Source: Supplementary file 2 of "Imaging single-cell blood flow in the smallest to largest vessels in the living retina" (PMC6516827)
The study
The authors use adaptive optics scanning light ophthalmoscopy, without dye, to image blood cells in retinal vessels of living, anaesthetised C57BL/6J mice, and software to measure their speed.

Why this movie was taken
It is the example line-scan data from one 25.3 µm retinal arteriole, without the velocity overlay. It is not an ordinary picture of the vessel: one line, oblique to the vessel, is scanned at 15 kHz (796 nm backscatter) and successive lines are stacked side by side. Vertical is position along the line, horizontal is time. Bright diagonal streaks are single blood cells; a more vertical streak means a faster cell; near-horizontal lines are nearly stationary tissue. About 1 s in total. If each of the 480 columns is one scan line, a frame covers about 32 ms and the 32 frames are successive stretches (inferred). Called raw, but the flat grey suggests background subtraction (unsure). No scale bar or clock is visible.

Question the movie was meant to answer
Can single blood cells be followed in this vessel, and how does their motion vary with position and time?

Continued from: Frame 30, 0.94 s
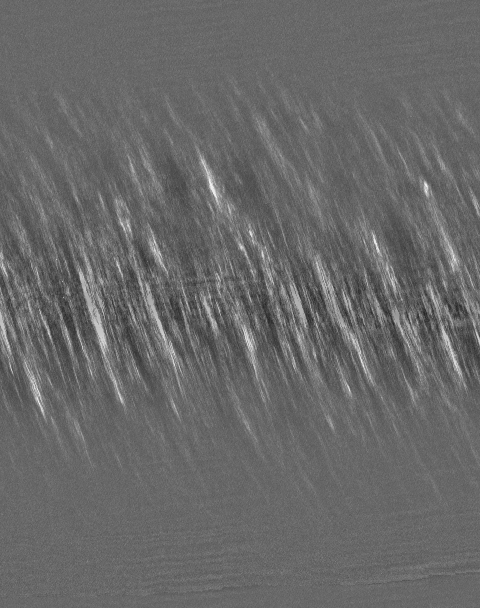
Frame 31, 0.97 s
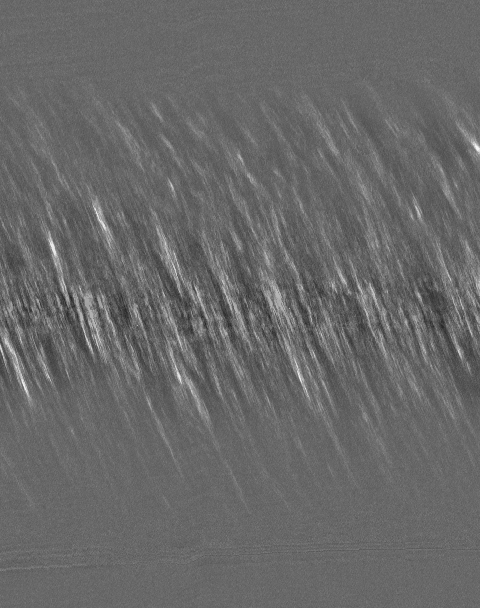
The arteriole remains in its late-beat flow, and its blood has at most slowed slightly. Many axial cells trace paths like those at 0.94 s and a few are shallower, but scatter between cells hides any firm change. None stalls or reverses. About 0.20 s after the upstroke near 0.77 s, no new pulse has come; a 0.3 s beat would put it near 1.07 s, so arterial recoil is probably still sustaining flow.

At the end of this stretch, a bright body near one wall, perhaps one cell or a close file, starts at roughly half the axial speed or less and then steepens as it moves inward, again consistent with wall drag.

The retina's upstream drift is ending. Tissue on both sides of the vessel makes a small upstream step together after about 13 ms, then lies nearly flat. The shared direction suggests the whole retina moved, probably through breathing or eye movement, rather than the vessel widening, which should push its two sides apart.

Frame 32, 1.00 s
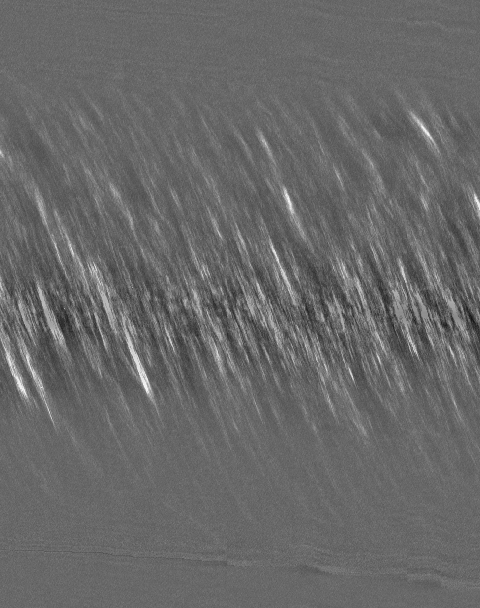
The arteriole is still carrying gentle late-beat flow, with no firm change in speed: most axial cells trace paths about as steep as at 0.97 s, and none stalls or reverses. About 0.23 s after the upstroke near 0.77 s, arterial recoil is probably still sustaining perfusion. Late in the stretch, a bright body near one wall moves at roughly half the axial speed, so the shear persists. Bright axial cells or close files stay traceable for several milliseconds.

The retina, not the blood, changed course. Its upstream drift has reversed: tissue beside the vessel slides downstream, slowly at first and then in small steps during the second half, and fainter tissue on the opposite side appears to follow. This again favours movement of the whole retina, through breathing or eye movement, over vessel widening. The drift is only a few per cent of axial cell speed. The roughly 1 s recording ends here, before the pulse expected near 1.07 s could test the rhythm again.

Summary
This retinal arteriole carries dense, cell-filled blood one way toward the capillaries, driven by the heart and slowed by drag at its walls. Axial cells generally trace the steepest, fastest paths and marginal cells lag, at every phase.

The blood slows from 0 to 0.13 s, then surges near 0.17 s. Axial paths roughly double in steepness within about 50 ms, peak near 0.23 s, fall quickly at first and then ease into a gentle late-beat flow through 0.45 s. The cycle repeats with upstrokes near 0.47 and 0.76 s, peaks near 0.52 and 0.82 s, and renewed slowing by 0.55 and 0.84 s. Two intervals of about 0.3 s, roughly 200 beats per minute, strongly suggest the heartbeat. Arterial recoil probably sustains flow between pulses, since no traceable cell stalls or reverses. The retina itself drifts to and fro by about 10–15 µm, far too slowly to explain the changes in blood speed. Recording ends before a fourth upstroke.

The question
The movie answers the question clearly. Individual cells or close files can be followed for several milliseconds without dye, best during slower flow (0.35, 0.61, 1.00 s). Crowding blurs axial cells at peak flow (0.81 s), and one trace cannot always be assigned to one cell.

Speed falls from axis toward walls throughout, with bending traces near the margin at 0.58, 0.61 and 0.74 s. It rises rapidly and falls gradually with each beat; compare 0.74 with 0.81 s, then 0.87 s. In the authors' velocity overlay of this same recording, axial cells run at about 11–12 mm/s before each upstroke and about 23 mm/s at the peak. The outermost traceable cells run at a little over half the axial speed in both phases, so the whole profile scales with the pulse. Speeds near the walls are less certain, because cells at several depths mix there.

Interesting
1. Some bright traces extend across much of the lumen, bending as they go (0.35, 0.74 s). A compact cell keeping to its streamline should cross an oblique line locally, so these may be cell files, cells drifting between layers, or an effect of a shallow scan angle. Confidence is low. Sparse red-cell labelling with two nearby scan lines could decide.

2. Bright files alternate with dark gaps, most visibly in slower flow (0.45, 0.74, 0.87 s). Red cells may cluster between plasma gaps, but orientation, focus and slower transit could produce the same contrast. Confidence is moderate for the pattern, low for its cause. Simultaneous plasma dye and red-cell labelling would test it.

3. The retina drifts upstream and back three times, turning near 0.25, 0.63 and 0.98 s, with tissue on both sides moving together. These turns are about 0.36 s apart and slip relative to the 0.3 s beat, so breathing is likelier than vessel widening; smaller shifts occur between them. Raw retinal videos made this way in mice do show respiratory and cardiac movement (PMC7556865). Confidence is moderate. Longer recordings synchronised with ECG and respiration would separate them.

4. The beat may not be strictly regular. In the authors' longer record of this vessel, the next upstroke comes near 1.13 s rather than 1.07 s, an interval of about 0.37 s, although 35 beats in 10 s average 0.29 s. Breathing or anaesthesia could vary the heart rate. Confidence is high for the interval, low for its cause; ECG with respiration would test it.

